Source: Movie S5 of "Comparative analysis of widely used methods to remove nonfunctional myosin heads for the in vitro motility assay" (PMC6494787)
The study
The authors use purified rabbit skeletal muscle proteins, without cells. Heavy meromyosin (HMM, a myosin motor fragment) is adsorbed to coated glass and fluorescent actin filaments are added with an MgATP-containing assay solution. They compare ways of dealing with nonfunctional motor heads, and test how the conditions of HMM adsorption matter.

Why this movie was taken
It belongs to the tests of 1 mM MgATP in the HMM incubation solution, on glass silanized with trimethylchlorosilane (TMCS), without affinity purification or blocking actin. The legend says MgATP was present during incubation, but the next movie has the same legend, so this may be the MgATP-free control; this is unsure. White: actin filaments labelled with rhodamine-phalloidin; HMM is not visible. Single fluorescence panel, 133.3 x 133.3 µm (about 0.26 µm per pixel), 28.1°C, 100 frames at a stated 4.98 frames per second (about 0.2 s apart, about 20 s in all).

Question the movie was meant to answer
How do actin filaments behave on this HMM surface: what fraction move, how fast, and does this depend on filament length?

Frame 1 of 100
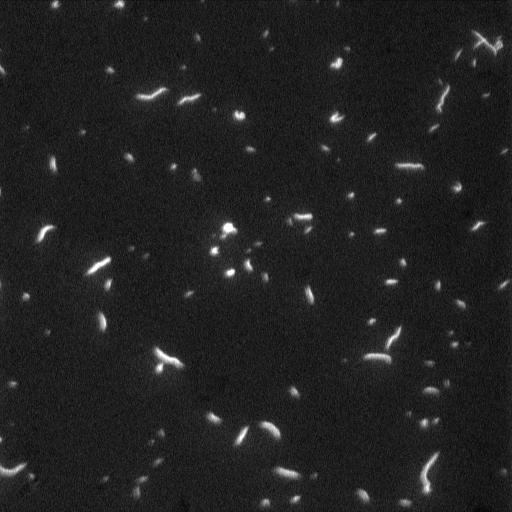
This is a stripped-down muscle contraction system: HMM, the two-headed motor fragment of myosin, sits on silanized glass and actin filaments lie on top of it. In a working assay, each head binds ATP, lets go of actin, hydrolyses the ATP, rebinds and makes a power stroke of several nanometres as phosphate leaves. Because actin is polar, the strokes of many heads add up, and the filament slides pointed end first, at several µm/s in similar assays near this temperature. Heads that ATP cannot release act as tethers, so they can slow, pin, buckle or break a filament. A longer filament meets more working heads but also more dead ones, which is why length matters. ATP present while HMM adsorbs might change how the heads settle on the glass; whether this surface received it is uncertain.

The actin is already bound or held close to the surface, as sparse, separate filaments without a common orientation. Most are only about 1–4 µm long, and a few reach roughly 8–12 µm. Several long ones are bent, and some actin sits in compact bright knots, probably coiled or bundled filaments. Bends fit either sliding or pinning, so one frame cannot tell which filaments are moving.

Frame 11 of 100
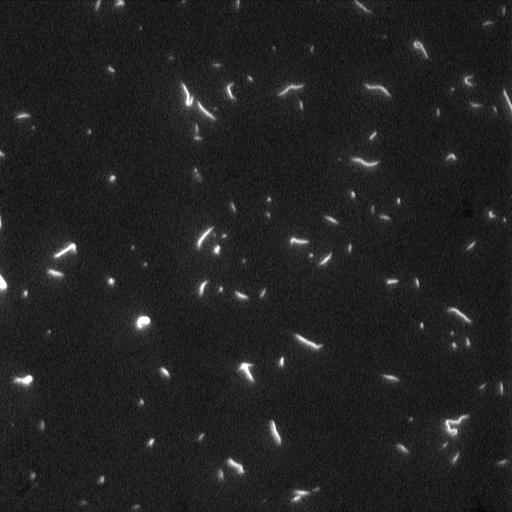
HMM on this surface is actively cycling: filaments slide lengthwise along curved tracks in different directions, which rules out flow carrying them. One long filament in the lower right half travelled about 19 µm in 2 s, or roughly 9 µm/s.

The propulsion is not smooth everywhere. A left-central filament doubled back through a hairpin. Another ran straight for about 1 s, then collapsed into a compact knot, and the long filament near the lower right corner slowed and folded into a zigzag. This is buckling: heads along the rear keep pushing while the front is held, probably by an ATP-insensitive head. Such arrest can be temporary, since the central bright knot unrolled and glided away, showing it was a coiled filament.

Many of the shortest pieces stayed in place, some swivelling, as expected for a single-point tether. Probably too few working heads reach them to overcome even one dead head, whereas long filaments recruit enough force to bend or break free.

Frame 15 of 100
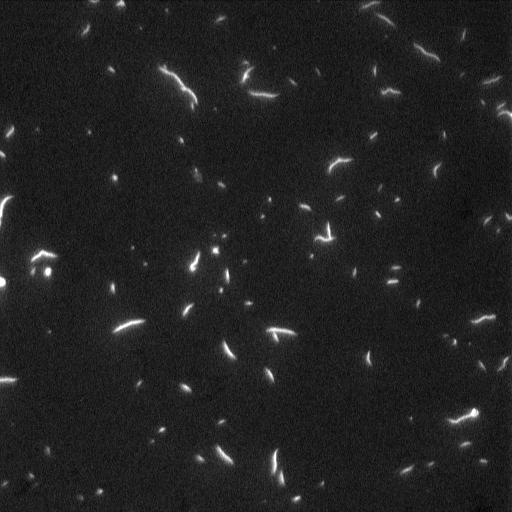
The HMM layer keeps sliding actin, and speed depends little on length above a few micrometres: the 8 µm filament just right of centre covered about 7 µm in 0.8 s (roughly 9 µm/s), and two filaments of about 3 µm nearby kept almost the same pace. My earlier length argument therefore holds best for the smallest specks, many of which still do not advance; some 3 µm rods also stay put, so a single dead head may matter more than length.

Pinning and release continue together. The large bright knot left of centre unrolled within 0.6 s into a filament about 9 µm long, and the zigzag at lower right straightened, then bunched at one end. The upper-right wavy filament crumpled while a short filament, sliding the opposite way, ran along it; the short one then left upward and the longer one opened out again, so this was an encounter between two filaments rather than a break.

The Y-shape below centre proved to be two crossing filaments, which separated in roughly opposite directions, each probably following its own polarity.

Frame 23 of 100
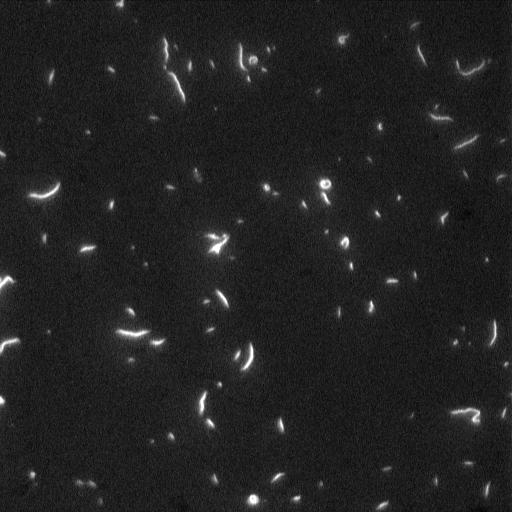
Working HMM heads keep pushing filaments after their fronts have caught, and the arrested actin now folds, coils or turns back on itself. The 8 µm filament left of centre in the lower half was sliding leftward when its front stopped; its rear ran in until it was a compact knot within about 0.6 s, then it paid out again rightward, ending almost where it began. The front probably bent round until its pointed end faced the other way, so reversal needs no change in motor direction.

Above centre, a filament of about 7 µm stopped at its leading end and wound into a persistent ring about 3 µm across, as expected if a tethered front keeps being driven in a circle. Other small loops formed nearby and toward the top.

Unhindered speed is unchanged: the filament entering at the left edge advanced about 8–9 µm/s. Two upper-left filaments that had slid up the same line, a longer one leading, crumpled together where the leader's front caught. They then parted, one of about 6–7 µm continuing upward and one of about 9 µm heading back down, so by length the leader probably reversed and nothing broke. Several specks and a 3 µm rod remained fixed.

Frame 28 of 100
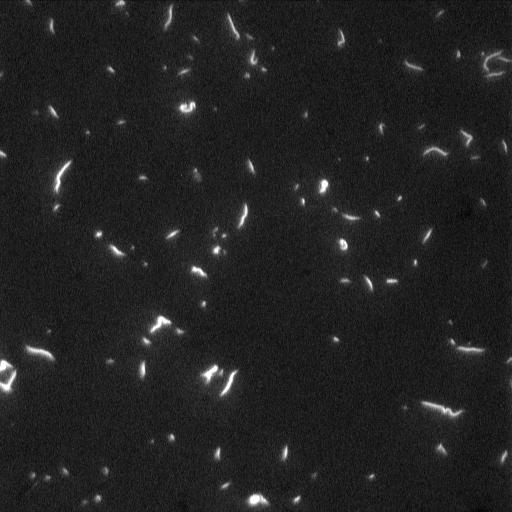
The HMM surface keeps trapping and releasing moving filaments without slowing those that remain free. The 8 µm filament entering at the lower left straightened as it slid, still at about 9 µm/s.

The two upper-left filaments moved in opposite directions, although both had first slid up the same line, which fits the longer one having turned round at its catch. Its new front then caught in turn, and heads behind drove its body into a coil within about 0.6 s. The ring above centre, which I called persistent, collapsed into a knot, while the loop near the top began to open.

The left-central knot dispersed into the two filaments that had run into each other there: a roughly 6 µm one slid away up and to the right, a shorter one went left. The bright specks left behind are not severed remnants, because they have lain there since the start; they are probably short filaments on lasting tethers. At lower left, a short filament crossed beneath a longer one and continued, so crossing alone need not arrest motion. The 3 µm rod right of centre stayed fixed, probably on dead heads.

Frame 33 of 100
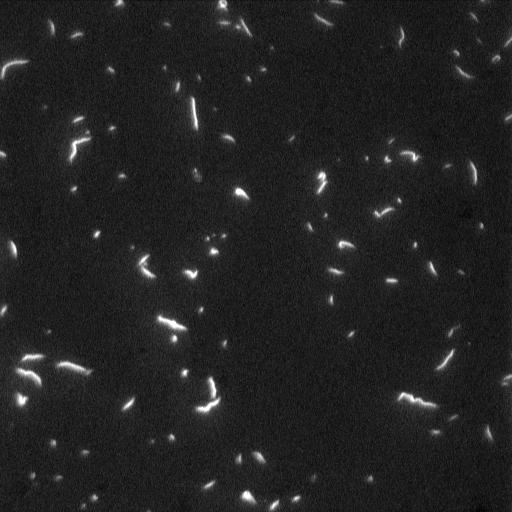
Functional HMM heads win back most of the caught actin over this second. Just left of centre in the upper half, a coil opens within about 0.8 s into a nearly straight 9 µm filament, and the lower-left V-shaped knot also pays out. The tangle at the left edge separates into three filaments, so it was crossing actin, not one looped filament.

New arrests appear at the same time. A 7 µm filament left of centre slides about 6 µm before bunching up. The upper-left filament runs freely for about 0.6 s, then kinks and turns sharply at its front. The long lower-right filament straightens, then buckles at its leading end. Local obstacles therefore probably stop fronts while the heads behind keep stroking.

Two converging filaments of about 3–4 µm travel at roughly 9–10 µm/s, matching the 8 µm lower-left filament, so moving speed still shows little length dependence. The 3 µm rod right of centre and several specks remain fixed, so their tethers outlast these transient catches.

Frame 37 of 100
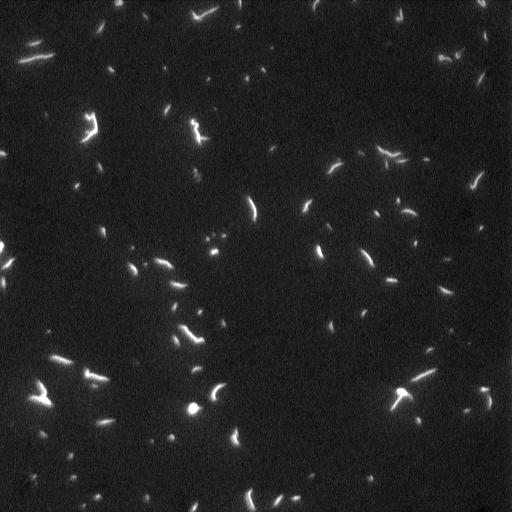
Opposing HMM-driven traffic shows here that polarity, not the surface, sets direction. A filament that had coiled up left of centre has reopened and slides leftward, passing alongside a piece of similar length (4–5 µm) that comes out of the neighbouring V heading the other way, both at about 10 µm/s. The V's other arm balls up, then extends again within about 0.4 s, so that catch was brief.

Two long filaments crossing in an L, lower centre, separate differently: one winds into a compact knot, while the other bunches and reopens as an arc. At lower left, two filaments converge and crumple where they meet, probably on a shared patch of dead heads, though simple overlap is possible.

The upper-left filament gets past its kink in about 0.4 s, but its front then reaches a short, balled filament and the whole body folds up. A separate filament of nearly 10 µm that entered above it straightens and slides on at about 9 µm/s, and the recently recovered 9 µm filament crumples again. The lower-right zigzag gathers into a knot that pays out in a new direction, probably a redirected front. The fixed 3 µm rod has not moved.

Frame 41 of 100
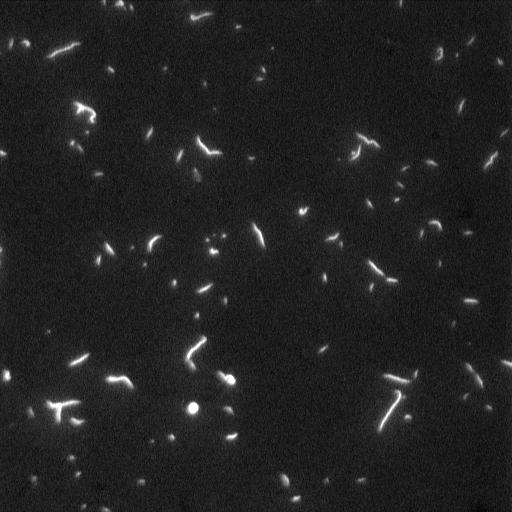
HMM motors redirect many caught filaments rather than releasing them along their original line. Left of centre in the lower half, a filament of about 7 µm bunches at its leading end, then feeds round that point within about 0.6 s and leaves toward the lower left, supporting the idea that a bent front re-engages heads along a new path. The lower-right knot pays out into a nearly straight 11 µm filament, while a neighbour of about 7 µm passes close by at roughly 9 µm/s.

The crumpled lower-left pair opens into a T, so that arrest was temporary. In contrast, the arc beside the compact bright knot catches at its front and balls up, and a shorter filament runs up to it. The bright knot itself stays closed.

Free filaments can turn without stopping: one left of centre swings from leftward to up and right, probably as its thermally bending tip finds new heads. The fixed 3 µm rod has not moved.

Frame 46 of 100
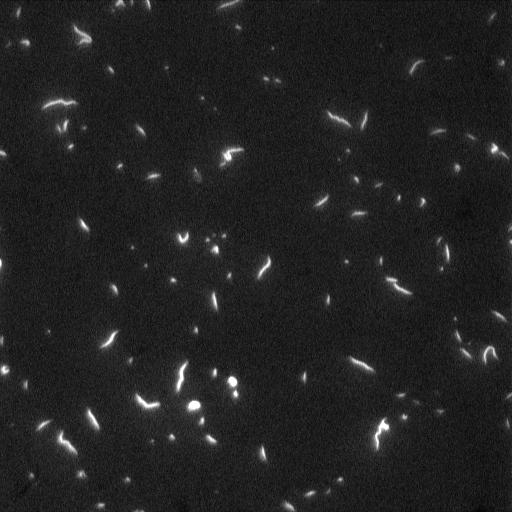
Dead heads immobilize particular filaments without making the surrounding surface impassable. A 5–6 µm filament runs into the fixed 3 µm rod, kinks briefly, and emerges beyond it after about 8–9 µm of travel in 1 s, while the rod stays put. Working heads therefore operate right beside its tethers.

The lower-left T separates into the two filaments that made it. A third, short filament slides in from the right, passes across one of them without stopping and leaves leftward.

Two long filaments in the lower left and lower centre each part from a piece of about 2 µm near a bend. Both pieces had been separate short filaments beside them about a second or more earlier, so they slid under the long ones and out again; severing is not needed to explain them.

Catch and release continue: the small central knot opens into a roughly 4 µm sliding filament and the upper-left crumple straightens, while the 11 µm lower-right filament and the recently recovered upper-central one buckle again. A free 7 µm filament still covers 9–10 µm.

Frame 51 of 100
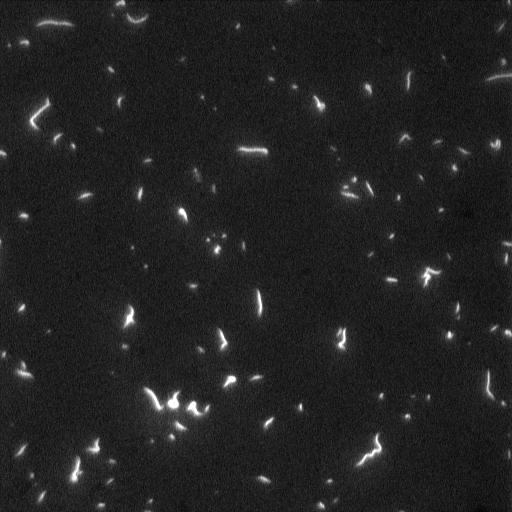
HMM keeps driving ends that have caught, and one filament clearly reverses here: the bent, 6 µm filament at lower left of centre catches at its right end, is packed into a knot within about 0.6 s, then pays out again toward the upper left. Its neighbour balls up on reaching the same area, while both compact bright knots begin to unwind, so even long-lived coils keep working heads attached.

Three crumples coincide with encounters between filaments. A short piece meets a rising one at left, another reaches the 8 µm filament right of centre, and the filament that passed the fixed rod meets a descending one. Crossing alone did not stop actin earlier, so shared dead heads or mutual obstruction are both possible.

Free speed is unchanged: the 6 µm filament at centre covers about 9 µm in 1 s, and a roughly 3 µm one at left about the same. A piece of about 1 µm lower left of centre hardly moves for 0.4 s, then accelerates to about 9 µm/s, as expected when a tether lets go. The 3 µm rod stays fixed.

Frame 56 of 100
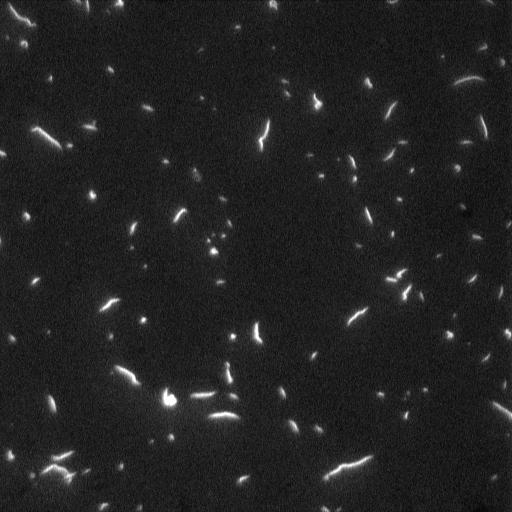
The HMM surface returns most caught actin to sliding, and three tangles resolve into separate filaments. The loop right of centre parts into a 6 µm filament and a short piece leaving in opposite directions, and the cluster beside the fixed rod also opens. Those crumples were therefore at least partly encounters that the motors drove apart.

Two filaments of about 5–6 µm, left and lower left of centre, move off while short pieces stay behind as specks. Each speck is a separate short filament that had just slid into the longer one and now stays put, so neither needs severing.

The 8 µm upper-central filament collapses within about 0.4 s, then pays out upward. The lower-right zigzag straightens to roughly 14 µm, its front advancing about 9 µm/s, so length itself does not prevent recovery.

Both compact knots open fully after about 2–3 s packed: one releases an 8 µm filament, the other a 6–7 µm filament that slides left. The neighbouring filament that balled up last second stays compact as a short filament runs into it from below.

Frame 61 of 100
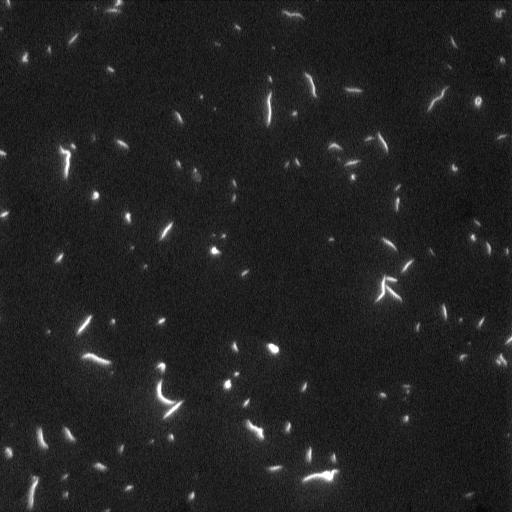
Working HMM heads unwind the knot at lower left of centre that had formed about 2 s earlier: the short filament that ran into it from below comes out at the top and slides away, then the rest opens within about 0.6 s into an arc of roughly 8 µm. Meanwhile the 6–7 µm filament freed from the neighbouring knot passes through the same spot and leaves toward the lower left. Its arrival may have nudged the coil loose, but the timing could be chance.

The 14 µm lower-right filament feeds actin into a fixed catch site while its front pays out beyond it. Its rear advances about 9 µm and its front about 6 µm, so the slack gathers there, suggesting that a local tether slowed part of the filament without stopping it all.

New arrests continue. Near centre, a filament balls up within about 0.6 s; at upper right, another winds into a ring about 2 µm across. The lower-left crumple separates into sliding filaments, while the 3 µm rod stays fixed as neighbours converge on it.

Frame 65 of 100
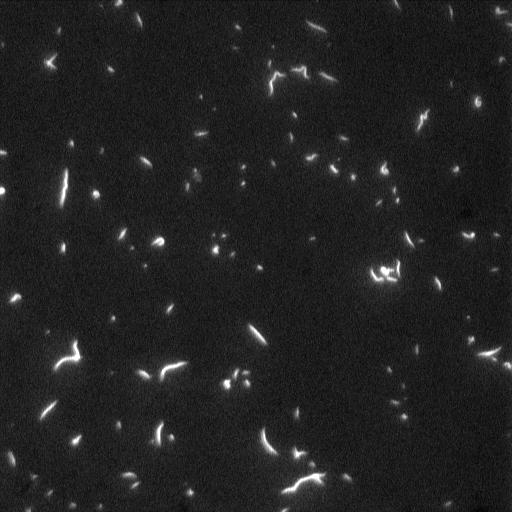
Working HMM heads quickly undo one recent arrest: the ball near centre, formed just before this interval, pays out within about 0.4 s into a straight 7 µm filament that leaves up and to the left. The crumpled filament at left likewise straightens to nearly 10 µm, its front advancing about 9 µm/s. The short piece left where it had bent is not a fragment, because it was fixed there long before the filament arrived; it may mark a tethering patch.

Front catches keep appearing. Left of centre, a 5–6 µm filament packs into a knot within about 0.6 s and is just reopening; two upper-central filaments kink sharply at their leading ends. The 8 µm arc at lower left of centre instead bends its front rightward and keeps sliding, so redirection need not involve arrest.

Around the fixed 3 µm rod the actin crowds into a denser tangle with a bright bunched centre as another filament descends into it. Shared dead heads or mutual obstruction could hold it, yet a neighbour escapes upward at almost 9 µm/s.

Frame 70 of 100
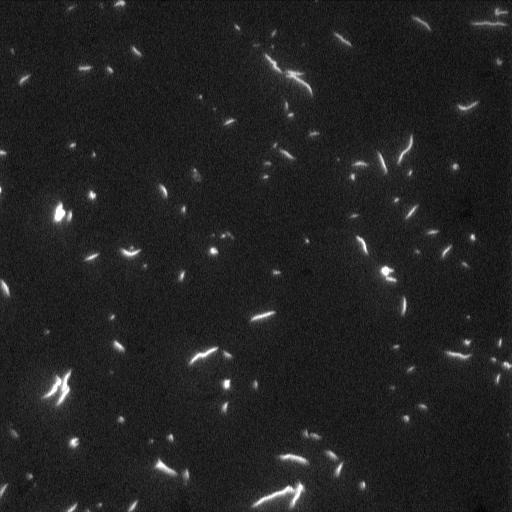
Working HMM heads pull most of last second's tangles apart. At the fixed rod, one filament leaves upward and to the left at about 9 µm/s while another exits downward, so the crowding there was largely transient; the rod and a bright knot remain. The left-of-centre knot opens within about 0.2 s and slides leftward before bowing around a fixed speck, probably a tethered short filament. The upper-right ring and a neighbouring zigzag also pay out, and the two kinked upper-central filaments straighten.

The nearly 10 µm filament at left suffers the opposite fate: its lower, leading end catches and its rear packs into a knot over about 0.6 s. A short piece passes alongside at about 8.5 µm/s, so whatever holds that front is very local.

The 7 µm central filament stops moving up and left, folds into a hook and leaves to the right within about 0.6 s, another front redirection. The lower-left V parts into the two filaments that had met to form it, while a third slides in from below and overlaps them, so nothing broke there.

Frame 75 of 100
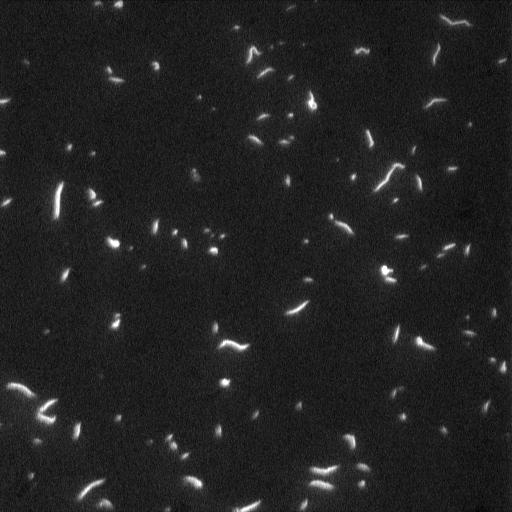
HMM heads release the large knot at left, but along a reversed path: the nearly 10 µm filament that caught at its lower end pays out upward within about 0.6 s, straightening from the catch site. This fits a front that folded back and re-engaged heads facing the other way.

The filament bowed around the fixed left-of-centre speck slips off it, then balls up a few µm away over about 0.6 s and begins to reopen, so the speck was not its only obstacle. At lower left, the longest of three overlapping filaments leaves at about 10 µm/s, while the other two, each about 5–6 µm, end up meeting in a hairpin shape.

Crossing again proves harmless. Right of centre, a short piece slides about 10 µm rightward over a longer descending filament, so their present bent shape is two overlapping filaments. Another short piece crosses the 8 µm filament just below and left of centre without stopping.

Both upper-central filaments catch again at their fronts, so their straightening was brief. The fixed 3 µm rod stays put.

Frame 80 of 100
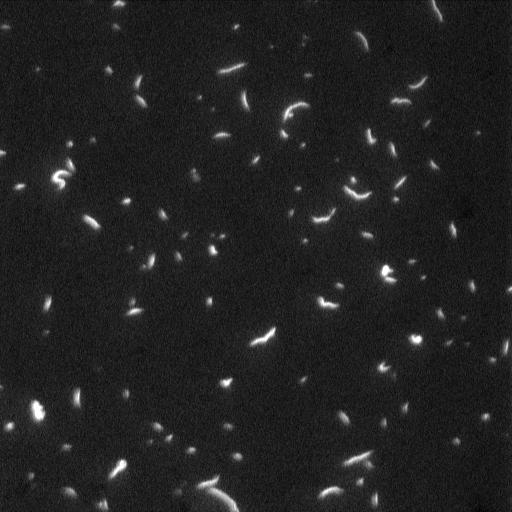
Working HMM heads drive the reversed left filament into a second arrest. Its upper end, leading since the turnaround, catches within 0.2 s, and its lower end keeps running upward at about 8 µm/s, folding the body into an S. Thrust from below supports a redirected front.

The neighbouring ball reopens almost at once into a roughly 6 µm filament that slides away at 8–9 µm/s. Both upper-central filaments also recover, one uncoiling into an arc and the other straightening to about 8 µm, so those catches were again transient. Elsewhere, the two filaments of the lower-left hairpin collapse together into a single bright clump, and a filament at lower right balls up within about 0.4 s; both remain packed, probably on stronger or multiple tethers.

Right of centre, the overlapping shape separates within 0.2 s; the short piece turns upward while the longer one slides down and left, confirming two filaments. The fixed 3 µm rod and its adjoining bright knot stay put.

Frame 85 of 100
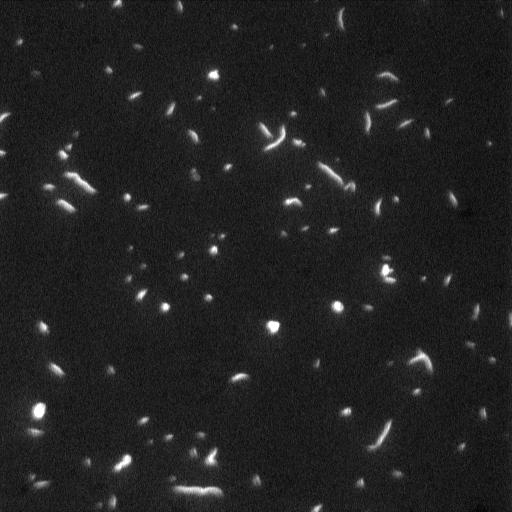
Dead heads take several filaments out of motion at once, while working heads still drive the rest. Near centre, an 8 µm filament catches at its upper, leading end, and its rear runs in until it is a compact knot within about 0.6 s. A neighbour of about 6 µm to its right and another in the upper centre pack up similarly, and none has reopened.

The lower-right ball, which I thought was strongly tethered, opens after only about 0.4 s more; it pays out downward and overlaps a second filament, so the arc there is probably two. The lower-left clump stays packed. The reversed left filament pays out to lower right as a nearly straight 9–10 µm filament, a second redirection.

At the bottom, a filament of about 13 µm slides leftward at roughly 9 µm/s, so length does not slow free motion. The upper-central arc passes a fixed speck and crosses a short piece without arrest. The fixed 3 µm rod stays put.

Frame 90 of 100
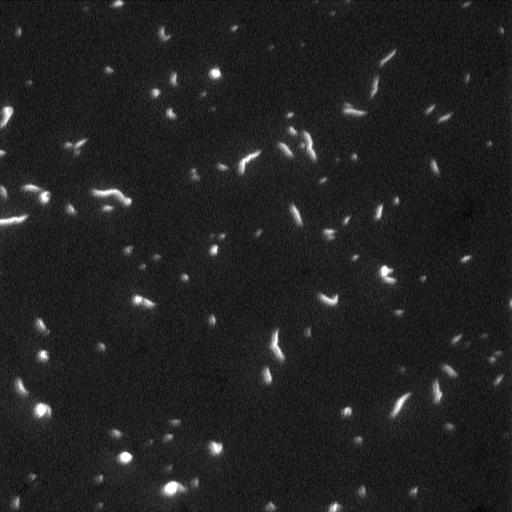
Working HMM heads reopen two of the three knots just formed. The 8 µm central filament pays out downward in about 0.4 s, back the way its rear came in, so this is another apparent reversal; its 6 µm neighbour starts opening only about 0.6 s into the interval. The upper-central knot stays packed. Just above centre, a filament balls up and straightens again within about 0.8 s, now heading downward.

Arrests shift to the lower left. The 13 µm filament catches at its left, leading end while its rear keeps running in at about 9 µm/s, packing most of it into a knot: length does not slow free motion, but it does not prevent arrest either. Two nearby filaments also pack into knots. The older clump releases a piece of about 5 µm up and to the left, but bright actin remains, so it probably held more than one filament or fragment.

The lower-right arc separates, confirming two filaments, and the crossed pair above centre parts without arrest. The fixed 3 µm rod stays put.

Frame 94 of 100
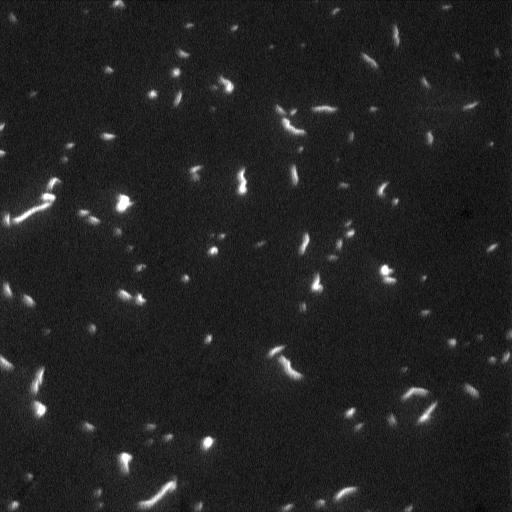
HMM heads recover most of the knots packed earlier, including the largest: the filament of about 13 µm at lower left pays out steadily toward the lower left into a nearly straight arc of at least 10 µm. Its front catch was thus another temporary arrest. The upper-central knot opens within 0.4 s, but its front bunches again. At left, a small ball unrolls downward just as the long-packed clump below it pays out a piece upward, and the two run into each other and overlap.

The left filament that had been redirected twice catches at its lower right end, exactly where a short piece had been stuck for about 2 s, and its rear runs in until it is compact over 0.6–0.8 s. This is a third obstacle for the same actin, and the stuck piece probably marks a tethering patch. The 8 µm filament above centre straightens as it slides down, then begins bunching at its front.

Below centre, two filaments meet and slide past each other in opposite directions, without arrest. Free filaments of 4–5 µm near centre still move at 9–10 µm/s, and the fixed 3 µm rod has not moved.

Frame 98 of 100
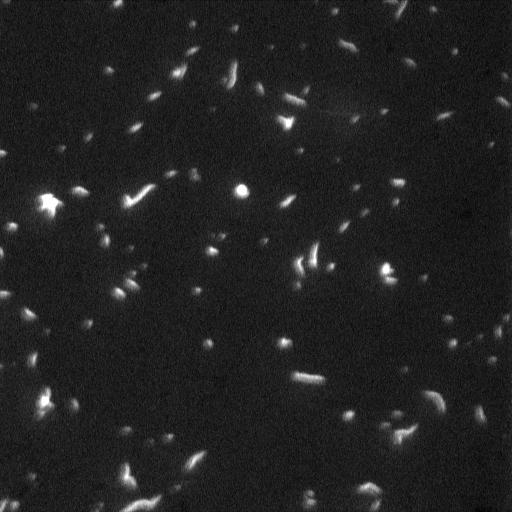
HMM heads give this last stretch an almost balanced exchange between arrest and release. The left filament that caught at its lower right end pays out to the upper right within about 0.6 s as a nearly straight filament of about 9 µm, a third redirection of the same actin. The knots at upper left of centre and at lower left of centre also open.

Meanwhile, a filament of about 12 µm near the left edge catches at its upper right end, where a short piece lay; its rear runs in until it forms a bright knot. The 8 µm filament above centre completes its collapse into a round ball, and the neighbouring upper-central arc packs within about 0.4 s. A 6 µm filament slides just past that knot at about 10 µm/s, again pointing to very local obstacles.

Near centre, two filaments pass side by side in opposite directions. The fixed 3 µm rod stays put.

